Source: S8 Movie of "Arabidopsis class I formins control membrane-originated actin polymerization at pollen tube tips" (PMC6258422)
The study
The authors use Arabidopsis T-DNA insertion mutants and live-cell imaging to test what two class I formins, AtFH3 and AtFH5 (proteins able to nucleate actin filaments), do in pollen tubes. They compare wild type, the single mutants fh3-1 and fh5-2, and the double mutant.

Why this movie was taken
It is the fh3-1 member (AtFH3 knockout) of a four-genotype set of actin movies. Actin filaments are labelled with Lifeact-eGFP, expressed from the Lat52 promoter and brought into the mutant by crossing; it is shown in greyscale, brighter meaning more labelled actin. Single panel, one pollen tube, with its tip towards the top of the frame. Time-lapse Z-series were taken with 0.7 µm steps; how the planes were combined for the movie is not stated. One frame every 2 s, 180 frames, printed clock 0 to 358 s. No scale bar is visible in the frames shown, and pixel size is not given.

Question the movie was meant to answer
How are actin filaments arranged at the tip and along the shank of a pollen tube lacking AtFH3, and how do they change over time?

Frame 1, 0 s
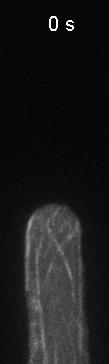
A pollen tube is a single cell that elongates only at its dome-shaped tip, where secretory vesicles fuse and add membrane and wall material. In pollen tubes generally, myosins carry organelles and vesicles along lengthwise actin cables in the shank, while filaments polymerized from the plasma membrane at the apex help to position vesicles and turn traffic around (PMC7744591). Class I formins span the membrane and can nucleate filaments and elongate them from profilin-bound actin. Tagged AtFH5 is restricted to the apical membrane, whereas AtFH3 lines the whole tube's membrane (PMC9232206). This tube lacks AtFH3 but should still have AtFH5.

At the start, the mutant still assembles filamentous actin in both regions. Lifeact-eGFP marks fine, oblique filaments within the apical dome, a stronger cortical signal along one flank just behind it, and long, roughly axial cables in the shank. Several subapical filaments run obliquely and cross the tube. The diffuse signal between them is probably unbound probe, monomeric actin and unresolved filaments.

AtFH3 is therefore not indispensable for actin assembly here, but the apex looks depleted: it is only about as bright as the shank, whereas the study's wild-type tube starts with a dense apical cap nearly twice as bright as its shank.

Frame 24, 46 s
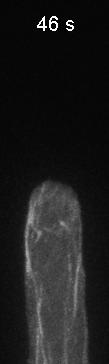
The fh3-1 tube keeps growing while it rebuilds its tip actin: the dome advances by about 0.4 tube widths in 46 s, fairly steadily. Along one flank, a bright node where an oblique filament meets the cortical cable travels tipward by about 0.8 tube widths between 8 and 22 s, several times faster than growth, then slows. The filament zippering onto the cable would fit, as would pulling by cargo in the tipward cortical lane that pollen tubes generally have (PMC7744591). On the opposite flank, cable features instead drift rearward after about 36 s.

Actin turns over fastest at the apex and subapex, where Lifeact-eGFP shows a different filament pattern every few seconds. One long oblique filament reaches from a shoulder across the subapex at 38-40 s, kinks at 42 s, has lost its shoulder contact by 44 s, and is replaced by short, bent, partly transverse pieces at 46 s. Bending before breaking favours buckling followed by severing, although depolymerization or movement out of the sampled planes could contribute.

Shank cables bend and shift but remain mostly lengthwise. Loss of AtFH3 therefore abolishes neither growth nor these cables; AtFH5 or other nucleators probably supply filaments.

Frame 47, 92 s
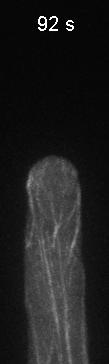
The fh3-1 tube keeps growing, with its dome advancing by nearly another half tube width, while apical actin is repeatedly rebuilt. At 62 s separate filaments run back from the dome. By 68 s Lifeact-eGFP is concentrated along the cortex of the apex and both shoulders, and at 76-84 s filaments reach back inside one flank. This fits assembly from apical membrane, where AtFH5 is a candidate, but filament ends cannot be followed.

Disorder also reaches farther back than the subapex: about two tube widths behind the tip, a bent filament projects inward from the flank at 62 s, forms an angular, partly transverse structure by 68 s, and is largely gone by 84 s. Buckling under myosin-driven flow, severing or sliding could explain this.

By 92 s oblique subapical filaments converge on a short bundle, with two long cables behind it. Bundling may be linking finer filaments to the shank array, though a change in the planes sampled could also bring these cables into view.

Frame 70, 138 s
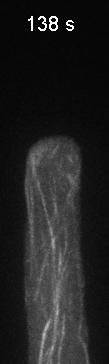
The fh3-1 tube keeps growing, though its dome advances only about a third of a tube width, somewhat more slowly after about 116 s. Apical actin shows a build-up and dispersal: Lifeact-eGFP gathers at the extreme apex at 100 s, forms a dense filamentous patch there by 108 s, and resolves into short filaments reaching inward at 116 s. By 130 s the dome is mostly diffuse. Membrane-based nucleation, perhaps by AtFH5, followed by severing and depolymerization would fit, but neither is visible directly.

Behind the dome, one flank cable twice swings its rear part inward. At 96-104 s that part crosses a central filament, and by 108 s the cable again lies along the flank with a free rear end. At 116 s it joins the central cables, then at 118-120 s it hinges into a nearly transverse filament that spans the subapex, thins by 126 s and is gone by 130 s. A cable held at the shoulder and pulled sideways at its other end, probably by myosin-driven movement, would look like this.

Filaments from both sides then converge on a central bundle, which one long filament from a shoulder still joins at 138 s. This strengthens the idea that bundling links subapical filaments to the shank, where cables stay largely lengthwise but regroup toward the tube's centre.

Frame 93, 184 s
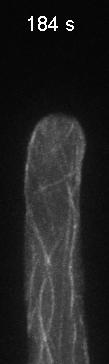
The fh3-1 tube distorts its bundled actin most strikingly so far. An oblique filament from one flank brightens at 146 s and meets the central bundle by 154 s. Over the next 14 s this junction shifts sideways to the opposite flank, so by 168 s the filament crosses almost transversely and forms a zigzag with the cable behind it. Only fragments remain there at 176 s, and a fainter crossing filament is present at 184 s. A linked cable buckling under myosin-driven force, then severed, would fit, though sliding or leaving the sampled planes could look similar.

Farther back, cables converge, separate around a lens-shaped gap and rejoin, so "largely lengthwise" now holds less well for the front of the shank.

The dome advances about 0.4 tube widths, faster after 160 s, and rounds up as its short filaments give way to mostly diffuse signal with cortical actin on the shoulders. Tip growth thus tolerates misaligned cables and a sparse apical array, at least briefly.

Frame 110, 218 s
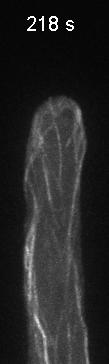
The fh3-1 tube moves its main shank bundle from the centre to the cortex while its apex fills with filaments. The lens-shaped gap closes into one bundle by 190 s, which splays against one flank at 196 s. A thick, bright flank cable then extends tipward by about a tube width between 198 and 210 s, leaving the centre nearly empty. Lateral bundling (zippering) would explain this, although filaments leaving the sampled planes could also help empty the centre. The cable bends at 212 s and its front part loosens into strands by 218 s, so bundling looks reversible, and the central bundle proves a temporary link to the shank. On the opposite flank a cable bows inward and kinks at 202-206 s, then straightens by 212 s.

The subapical crossing filament fragments at 192 s and is gone by 194 s. Before that the dome already carries oblique filaments, and by 192-200 s Lifeact-eGFP marks a mesh of short filaments there and a bright patch at one shoulder. By 206 s longer filaments run back, and at 218 s they are nearly axial, from the apex and shoulders. AtFH5-driven elongation from the membrane would fit. The dome advances about 0.3 tube widths, steadily, so growth tolerates both rearrangements.

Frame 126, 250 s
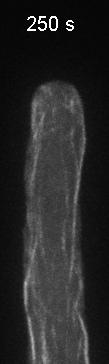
The fh3-1 tube releases the long axial filaments it had just built at its apex and carries them rearward. The clearest one lies free in the subapex and moves back about 0.4 tube widths between 218 and 228 s, keeping roughly its length, then is gone by 232-234 s. A second, nearer the centre, also withdraws from the apex from about 222 s, and its rear end meets the opposite flank cable by 230 s. A shift of both ends fits transport better than simple shortening. In pollen tubes generally, cytoplasm flows rearward through the centre (PMC7744591), so this flow probably carries filaments that severing or detachment freed from the membrane.

In the shank, the thick flank cable separates into a straight cortical strand and an oblique inner strand by 228 s. The inner strand frays at 234 s and is in pieces by 244 s, and the cable's bright front retreats by about a tube width between 228 and 248 s, supporting reversible bundling; severing could explain the pieces. The opposite cable kinks from 240 s.

By 250 s cables line both flanks, the centre is sparse, and only short filaments occupy the apex and shoulders. The dome advances about a quarter of a tube width, so growth does not require persistent axial filaments at the tip.

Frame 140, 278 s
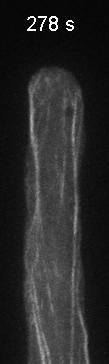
The fh3-1 tube gathers fine filaments at its shoulder into a bundle and re-forms long cortical cables up to the base of the dome. A filament mesh at one shoulder narrows to a point by 260 s, where an oblique filament continues inward and rearward. The mesh condenses into a short, bright bundle by 268 s, and by 274 s a nearly axial cable runs back from that region. Features along this flank's cables drift rearward at roughly five times the growth rate, so the cable may be fed from the shoulder while sliding back. Assembly at the membrane, perhaps by AtFH5, then crosslinking by bundling proteins and myosin-driven force, would explain this. The opposite flank cable also strengthens toward the shoulder. This is the clearest support so far for bundling linking tip filaments to the shank, now along the cortex rather than the centre.

Meanwhile, a bent inner filament crosses the subapex at 264 s, but straighter axial filaments lie there by 274-278 s, so misalignment again recovers. An apical patch at 264 s disperses by 274 s, and the dome advances nearly another quarter of a tube width.

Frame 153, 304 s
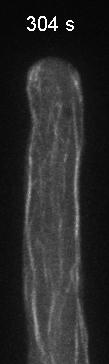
The fh3-1 tube lets its flank cables slide rearward, leaving a gap in one of them that it later bridges, while growth slows slightly. That cable bows obliquely inward by 286 s and ends abruptly behind, with only frayed filaments there. The gap persists until about 300 s, while the cable's bright stretch shifts back by roughly half a tube width and its shoulder end dims. By 304 s a thin strand again runs along the cortex through the gap. The opposite flank cable drifts back at about five times the growth rate. Rearward force from myosins walking toward tip-facing barbed ends, local severing, then zippering onto other cortical filaments would fit, though a cable leaving the sampled planes could mimic the break.

By 292 s a thin oblique filament branches from the first cable. It links to a brighter inner filament by 296 s and forms a bent, forked structure at 300 s, which is in near-axial pieces by 304 s: again misalignment followed by recovery.

Actin concentrates at both shoulders from 292 s, while the extreme apex stays mostly diffuse, so the shoulder-to-cable link seen earlier is also transient. The dome advances under 0.2 tube widths, about a fifth slower than before; whether actin rearrangement caused this is unclear.

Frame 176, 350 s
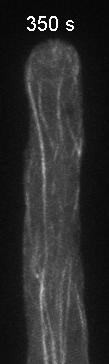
The fh3-1 tube builds a long cable that ties one shoulder directly to the shank interior. The old cable on that flank has broken up by 312 s. Lifeact-eGFP marks a new cable from the shoulder by 320 s, which turns inward by 328 s, crosses a remaining flank strand by 330-334 s, and by 342-350 s runs nearly axially for over two tube widths. Features along it move rearward several times faster than the tip advances while its front stays near the shoulder, so it is probably fed at the shoulder and drawn back. Elongation, perhaps by AtFH5, plus bundling and myosin-driven force would fit. This link persists longer than the earlier shoulder links, so such connections are not always fleeting.

Farther back, a bent, looped filament meets a bright bundle at 320 s. It straightens into a forked junction by 334 s, and several parallel strands follow by 342 s, again showing reversible bundling. The opposite flank cable fades from its front end rearward and kinks, as if it slid back without being replaced at the shoulder.

The dome advances about 0.3 tube widths, still at the reduced rate throughout, even as filaments reappear at the apex after 342 s.

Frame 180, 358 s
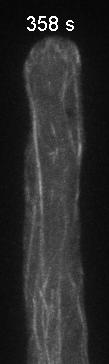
The fh3-1 tube keeps its long shoulder-to-shank cable sliding rearward while dismantling finer filaments beside it. The cable moves outward toward its flank and its bright stretch shifts back by about a third of a tube width, so its shoulder end dims, but it stays continuous. An inner oblique filament instead loses most of its length between 350 and 358 s, its front end receding while its rear end stays nearly in place. That fits depolymerization or severing better than the rearward transport inferred at 218-228 s, though part could have left the sampled planes. Just behind it, a short rod becomes a bent, then forked fragment, possibly by severing and crosslinking.

Farther back, the bright shank bundle loosens into thinner strands. Short filaments meanwhile spread along the apical cortex and the opposite shoulder as the dome advances only about 0.05 tube widths.

Over the whole movie, this tube without AtFH3 grows and makes apical filaments and cables that often misalign and regroup. The study's wild-type tube also shows crossing and regrouping cables, and bright shank filaments are no more oblique here than there. The clearer difference is at the apex, which averages about the shank's brightness in this tube but about 1.7 times it in the wild type. One tube per genotype makes this suggestive only.

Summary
The pollen tube is a single tip-growing cell. Filaments assembled near its apical membrane can feed into shank cables, along which myosins generally carry organelles and secretory vesicles. Without AtFH3, this tube still advances nearly three tube widths in 358 s, about a fifth more slowly after about 280 s.

Its apical actin stays sparse compared with the study's wild-type tube and alternates between diffuse and filamentous states. A patch builds by 108 s and disperses by 130 s, and long filaments run back from the apex at 218 s, but only short ones remain by 250 s. Shank cables also reorganize. They gather centrally at 138 s, zigzag at 168 s, collect at one flank at 206 s and line both flanks at 304 s. Features along flank cables often drift rearward, several times faster than the tip advances. A shoulder-to-shank cable forms from 320 s and persists to 358 s. Assembly by AtFH5 or other nucleators, reversible bundling, severing and myosin-driven force would explain this remodelling, but the movie labels only actin.

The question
The movie clearly describes this one tube: fine, variably oriented filaments and cortical patches at the apex and shoulders (0, 108, 218 and 358 s), and longer, mostly lengthwise cables in the shank (138 and 304 s). Apical patterns change within seconds. Shank cables last longer but bend, cross, split and rejoin (154-176, 218-244 and 320-342 s). AtFH3 is therefore not required for either array to form.

Beside the companion movies, the tip differs most. The apex is about as bright as the shank here, but about 1.7 times as bright in the wild-type tube and 0.6 times in the double mutant. That ranking fits reports that AtFH3 and AtFH5 share membrane-based polymerization (PMC7744591). Bright shank filaments are no more oblique here than in the wild type, where cables also cross, but they are more oblique in the double mutant. With one tube per genotype and planes combined in an unstated way, this is a comparison, not proof.

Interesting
1. Flank cables slide rearward, often by about a tube width every 25 s (36-60, 160-200, 240-304 and 326-358 s). The same measurement finds mostly slower drift in the wild-type tube. Cortical cables have barbed ends toward the tip (PMC7744591), so myosins moving tipward could push them back, and loss of AtFH3 from the shank membrane might loosen their anchorage. The motion is fairly clear, the cause a guess. Several tubes per genotype and myosin inhibition would test it.

2. Filaments and cables bend sharply before fragmenting or straightening (40-46, 154-176 and 320-342 s). Myosin-driven force may buckle them and severing may follow. The shapes are clear, the mechanism only moderately likely. Because the wild-type tube also shows a bent crossing cable, this need not reflect loss of AtFH3.

3. Filaments may be lost in two ways. One moves rearward at roughly constant length (218-228 s), while another shortens from its front (350-358 s). Release into cytoplasmic flow and severing or depolymerization could coexist. My confidence is moderate for the first, lower for the second. Faster volumetric imaging with tracked organelles, and mutants lacking severing proteins, would help.

